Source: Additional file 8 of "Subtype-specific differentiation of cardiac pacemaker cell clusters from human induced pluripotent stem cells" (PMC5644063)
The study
The authors try to steer human induced pluripotent stem cells (hiPSC) towards cardiac pacemaker-type cells using culture media alone, without adding genes during differentiation. hiPSC are co-cultured with visceral endoderm-like END-2 cells in serum-free medium for 10–12 days. Clusters are then cut out, moved to medium with 10% fetal bovine serum and kept to about 8 weeks in total before being tested.

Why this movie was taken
It shows one such cluster on a multi-electrode array (MEA), a culture surface with built-in electrodes. The cluster comes from hiPSC line #2, made from human dermal fibroblasts with retroviral Oct-4, Sox2 and Klf4; it serves as a replicate of the main line. For MEA work, clusters were plated on laminin/fibronectin-coated arrays and cultured for 3 days to attach. The view is a single greyscale transmitted-light panel with no fluorescent marker. No drug is mentioned for this movie. The exact age of the cluster, frame interval and scale are not given, and no clock or scale bar is visible in the two frames checked.

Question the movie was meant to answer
Does the cluster show any movement of its own, and if so, where and with what timing?

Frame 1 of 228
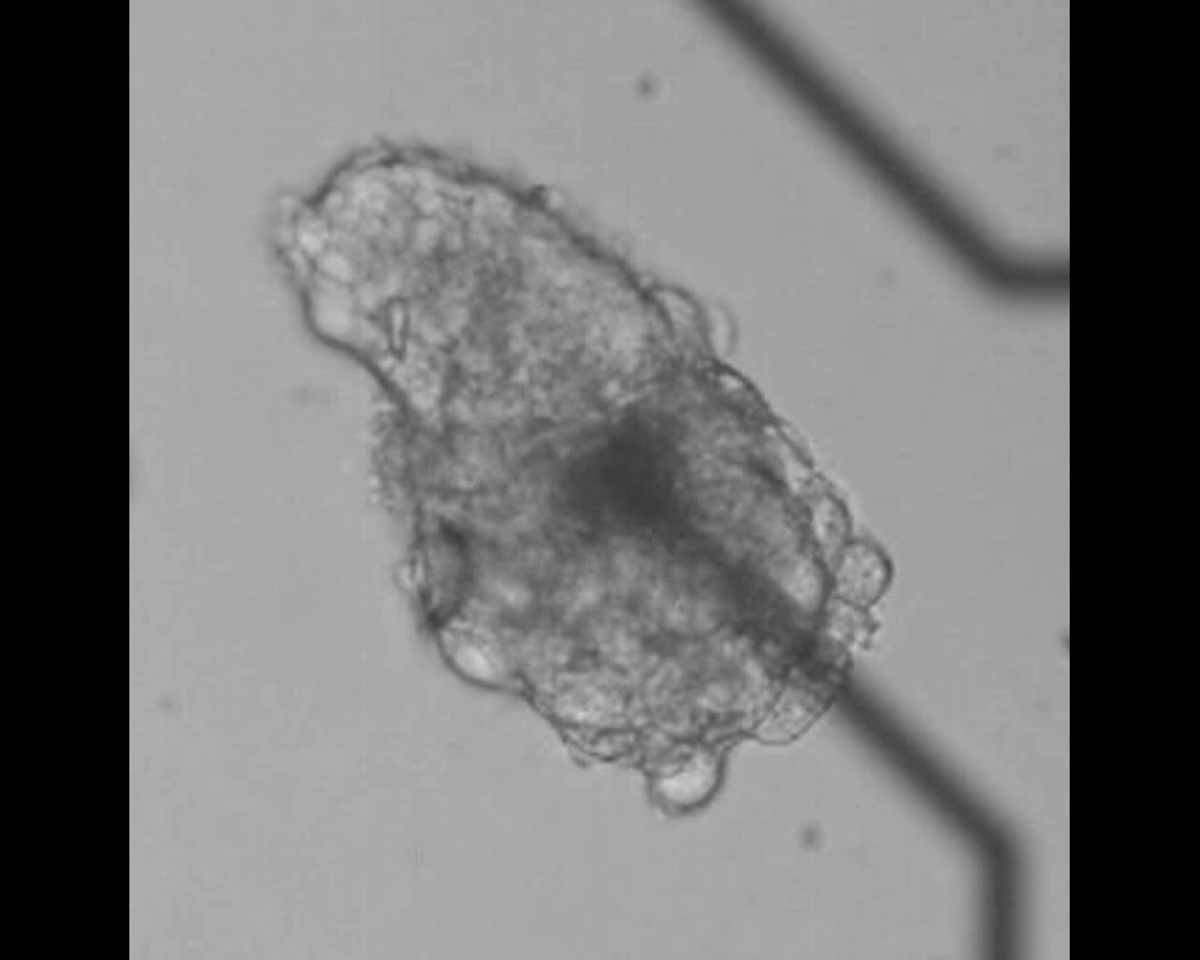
This cluster is a small three-dimensional tissue grown from human iPSC, which the END-2 co-culture and later serum were meant to push towards pacemaker-like heart cells. In the sinoatrial node, such cells depolarise by themselves between beats, through the HCN "funny" current and rhythmic calcium release from the sarcoplasmic reticulum. Each action potential lets in calcium, which triggers sarcomere shortening, and gap junctions pass the excitation to neighbours so that a group beats together. Node cells carry few myofibrils, so a pacemaker-rich cluster may move only weakly, and contractile cells elsewhere in it could do most of the pulling. The movie asks whether this cluster moves without a drug, and whether its parts move together.

At this moment the cells form a compact, elongated mass with two lobes joined at a slight waist. The larger lobe lies over an electrode and its lead, the dark patch beneath it, so the electrode is placed to sense local field potentials. The edge is mostly smooth, with rounded cells or fluid-filled vesicles bulging from it, and few cells have crawled out onto the coated surface. The tissue therefore probably keeps strong cell–cell cohesion and could deform as a unit. One still frame cannot show whether it is contracted or relaxed, and transmitted light cannot identify pacemaker cells.

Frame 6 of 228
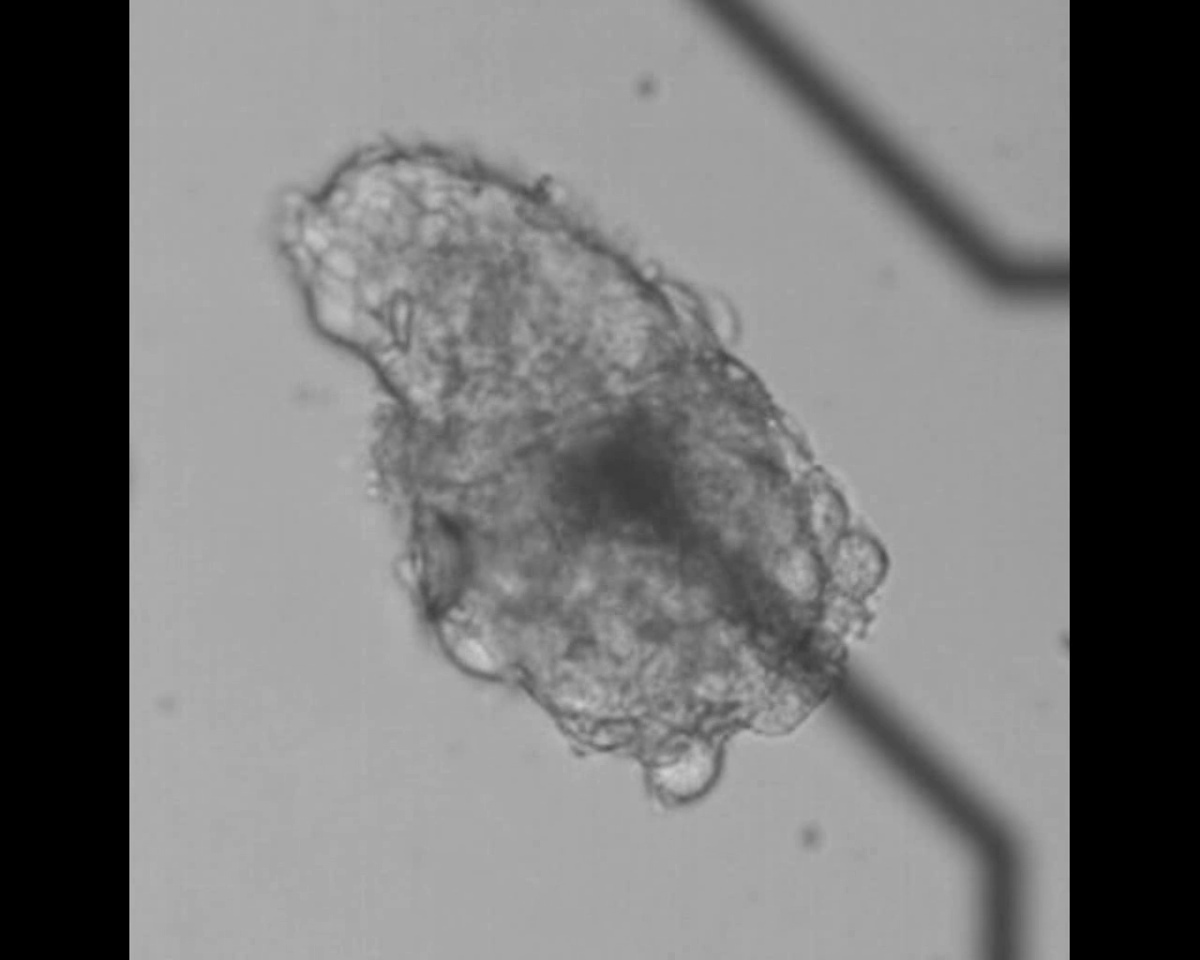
The cluster probably relaxes here, recoiling from a shape it already held when the movie opened. The vesicles along the free end of the larger lobe draw back toward the waist by about 1.5% of the cluster's length, while the smaller lobe swings back a shorter way, mostly across the long axis and toward the flank that carries the thin-walled vesicles. The electrode leads stay fixed, so stage drift cannot explain this, and the different directions at the two ends argue against the whole tissue sliding. Most of the return is over by frame 4, and a small remainder fades through frame 6.

A movement that slows as it approaches a steady shape fits calcium leaving the cytosol, cross-bridges detaching and stretched tissue recoiling. A contraction that settles into a hold is the alternative, and one half-excursion cannot exclude it. Both lobes change within the same few frames, so excitation may have spread between them through gap junctions, or one lobe may be dragging the other passively. The larger displacement does not locate the strongest cells, since uneven attachment also sets what moves. A repeat would be needed to call this beating.

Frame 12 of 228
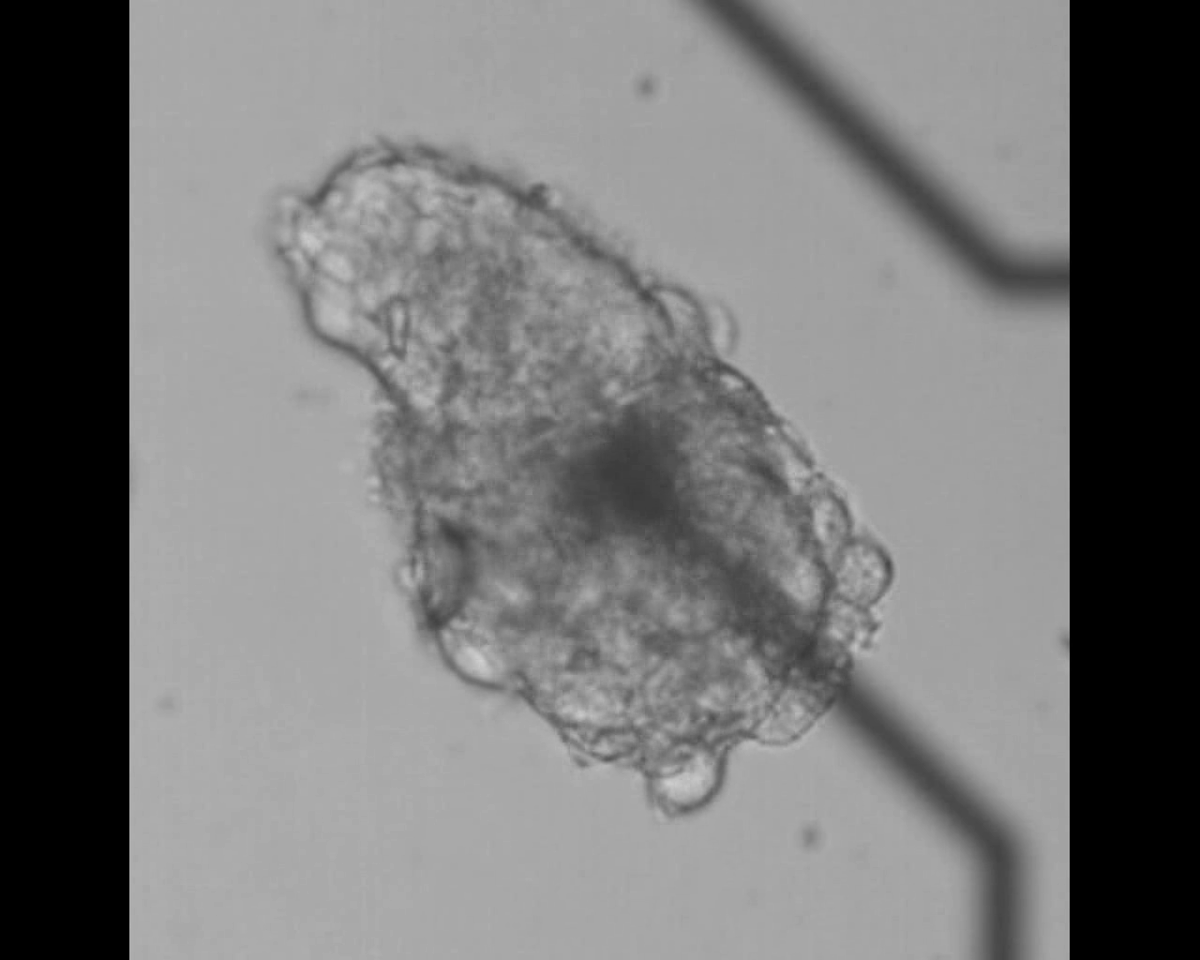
The cluster probably contracts at the end of this interval, pushing out of the short, wide shape it has held since the earlier recoil. It stays still through frame 10, the movement is under way by 11 and complete by 12. The vesicles at the free end of the larger lobe move outward and the cluster lengthens by just over 1%. The waist narrows by about 1% as its vesicle-bearing flank draws inward, but the smaller lobe mostly swings sideways, with its notched flank moving outward. The silhouette grows slightly, so the tissue may also be flattening or tilting in depth.

An abrupt departure from a steady shape fits an action potential opening L-type calcium channels and triggering release from the sarcoplasmic reticulum, so that sarcomeres shorten. It is also faster than the recoil after frame 1, as contraction usually is relative to relaxation. At frame 11 the free end has made about half of its movement and the smaller lobe only about a quarter. The smaller lobe may therefore follow, although a camera reading the image line by line could give the same order. A second excursion supports active movement, but rhythm needs further repeats.

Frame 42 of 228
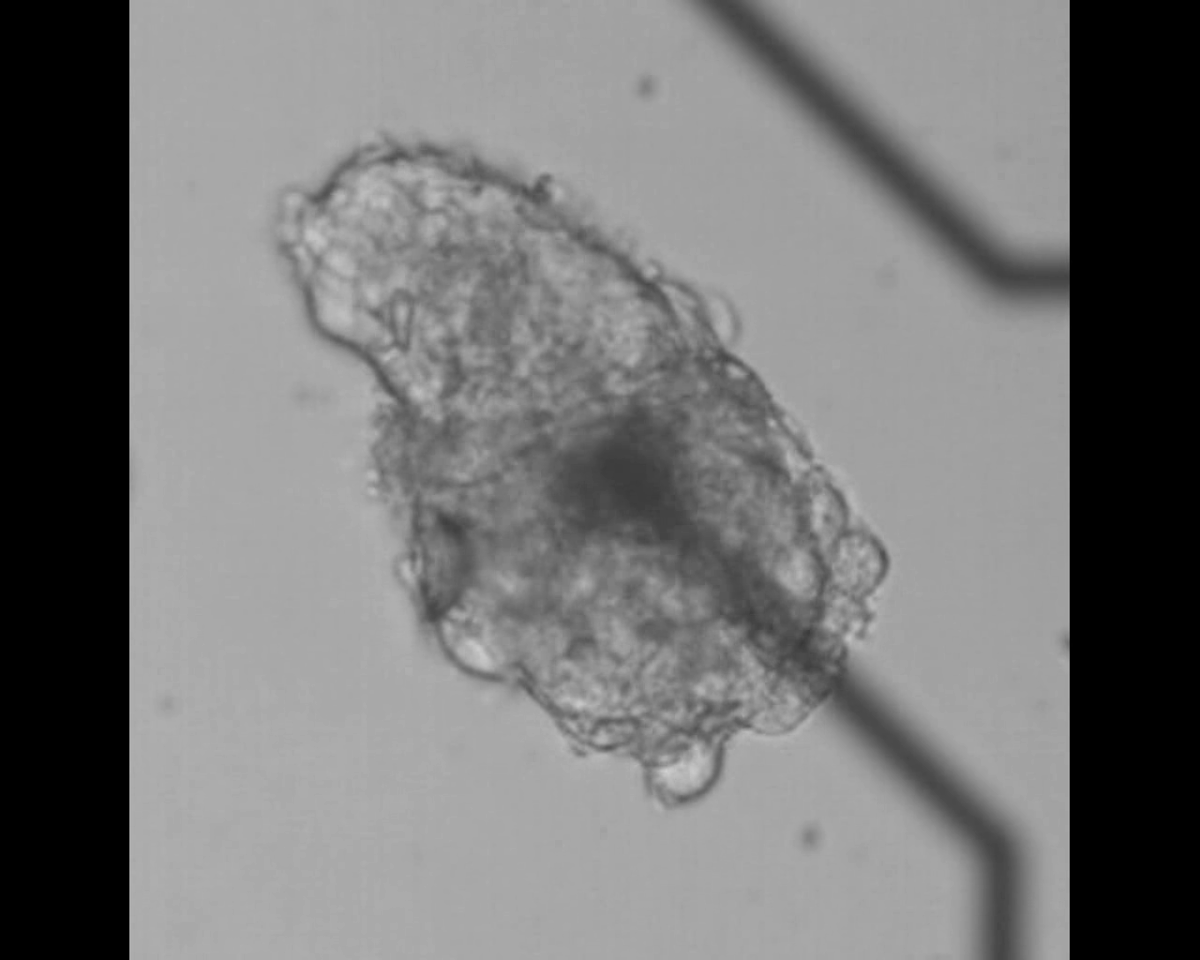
The cluster is beating: the excursion repeats without any added drug mentioned, so excitable, contractile cells are probably driving it. It recoils from the beat at frame 12 by about 15, beats again at 22–24 and once more at 32–34, is partway back at 35, and rests from about 37 through 42. The onsets, at 10–11, 21–22 and 31–32, are about 10–11 frames apart.

The brief state is the long one, reached quickly, left more slowly and followed by a longer pause. That time course favours the long shape as the contracted one. In each beat the vesicle-bearing flank draws inward at the waist while the free-end vesicles are pushed outward, so contractile cells running across the waist could be squeezing tissue lengthwise.

During the pauses, pacemaker-type cells could be slowly depolarising toward the next action potential, but motion cannot show this. Both lobes begin to move within one frame step, so the initiating site is unresolved.

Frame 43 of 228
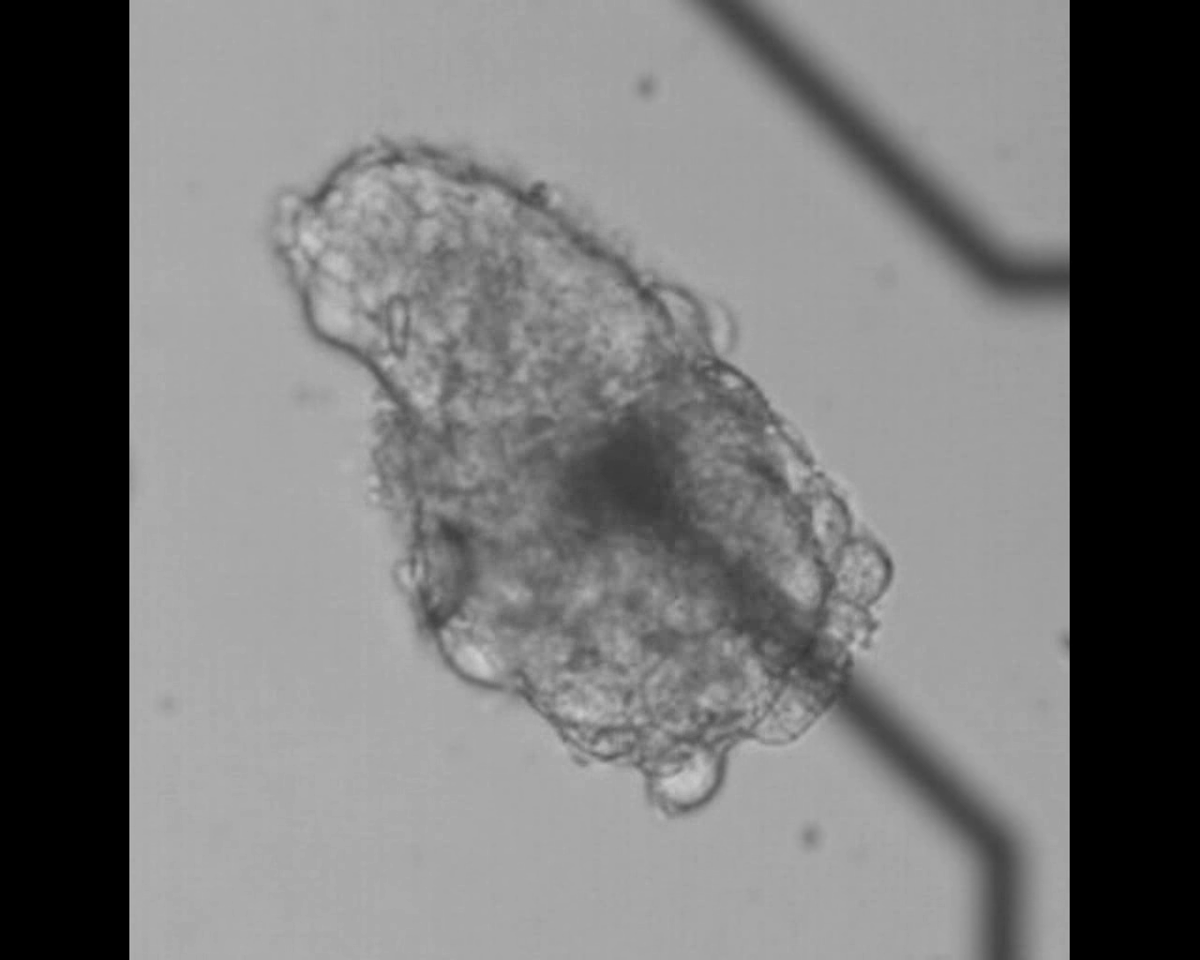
The cluster starts another beat: within one frame step its contractile cells probably shorten across the waist and drive the larger lobe lengthwise. The vesicle-bearing flank draws inward near the waist and the free-end vesicles are pushed outward almost to their full extent. The smaller lobe is carried sideways toward its notched side, so both of its flanks, and the slit-like gap between its cells, move the same way and its width hardly changes. The squeeze is therefore concentrated at the waist, and the smaller lobe mainly swings.

The abrupt onset after a quiet stretch fits an action potential opening L-type calcium channels, with sarcoplasmic reticulum release then activating the sarcomeres almost together. The swing could mean that contractile cells lie unevenly across the waist, or that the tissue is anchored unevenly beneath. The larger lobe may be contracting too or merely being displaced.

This onset comes about 11 frames after the one at 31–32, close to the earlier spacing, so the beating already looks fairly regular.

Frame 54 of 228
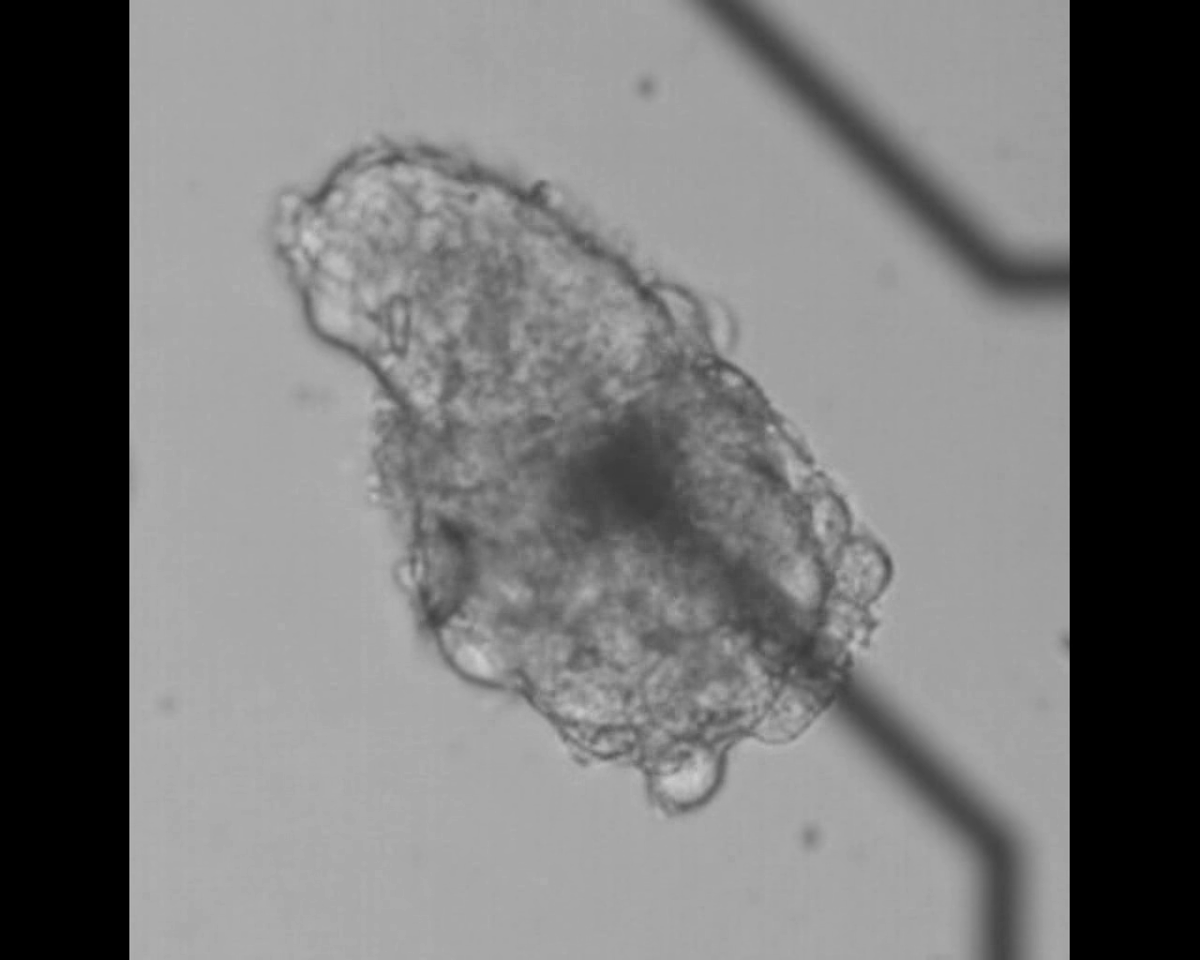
The cluster completes the beat begun at frame 43, rests, and then beats again. The vesicles at the free end of the larger lobe draw back toward the waist by about frame 47 and stay there through 53, probably as cytosolic calcium is cleared and stretched tissue recoils. By frame 54 they are pushed outward again and the outline approaches that at frame 43. The cluster therefore deforms elastically, with no visible creep or detachment from the coated surface.

Relaxation takes several frames, with intermediate shapes at 45 and 46, while the new lengthening appears within one step, between 53 and 54. Quick shortening with slower recovery is typical of cardiomyocytes, which further supports reading the long shape as contracted.

Beat onsets are now about 11, 10, 11 and 11 frames apart. This suggests a steady pacemaker drive, although the rate per minute remains unknown without a frame interval. Both lobes still begin to move within the same step.

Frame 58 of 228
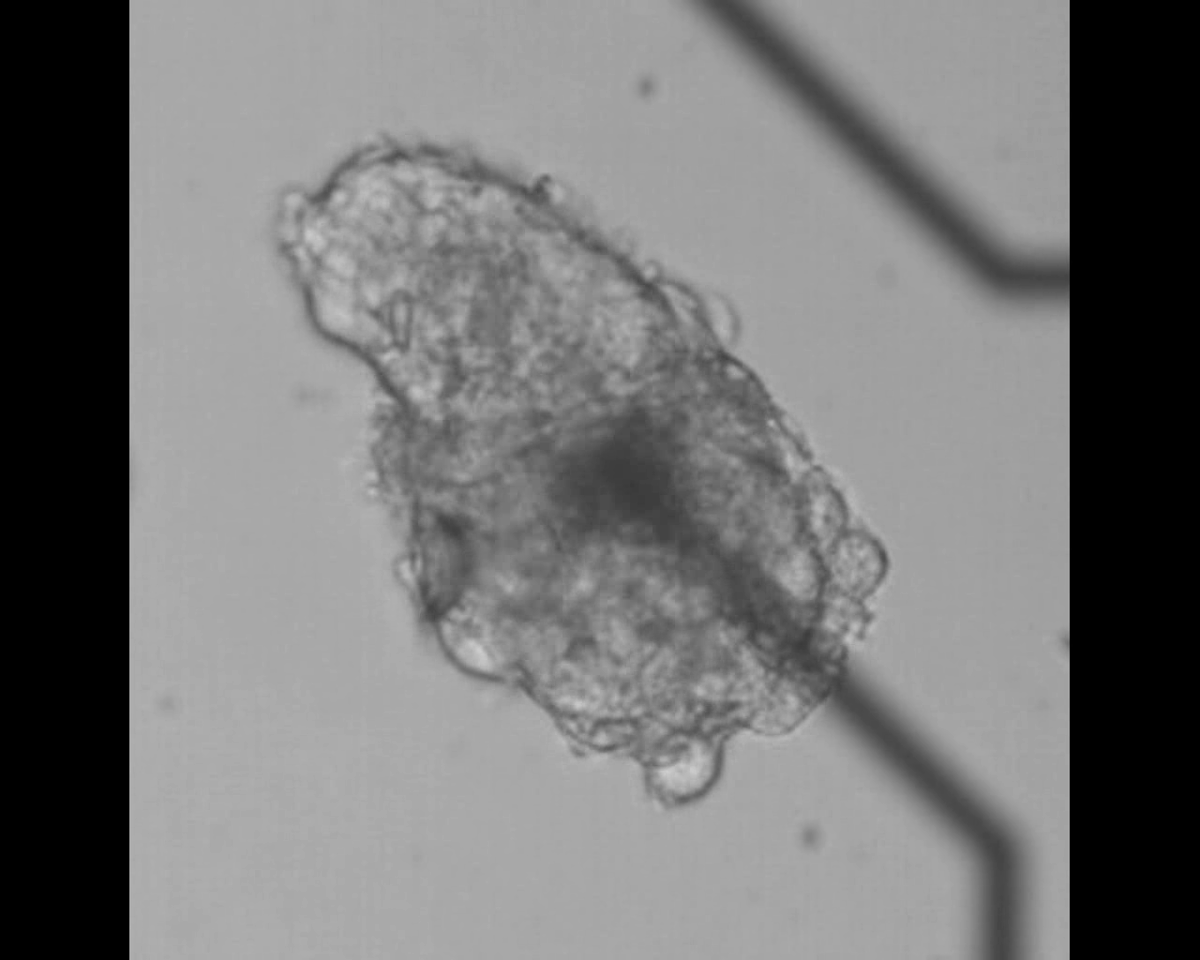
The cluster reaches the peak of the beat and returns to rest, probably because its contractile cells clear cytosolic calcium and elastic recoil restores the resting shape. The long shape peaks at frame 55, where the smaller lobe is still completing its swing. By 56 the vesicles at the free end of the larger lobe have drawn most of the way back toward the waist, and the remainder fades through 58. The vesicle-bearing flank moves outward again, so the waist widens as the whole tissue shortens.

A crease across the waist becomes a little clearer as the tissue shortens. The tissue there may be buckling as its ends come together, which would make the waist a compliant hinge between the lobes, although a small change in depth could also reveal it.

The return is still spread over about three steps, against one for the onset. Its largest step, between 55 and 56, is bigger than in the previous beat, probably because the recording skips a moment there. The slow tail again favours the long shape as the contracted one.

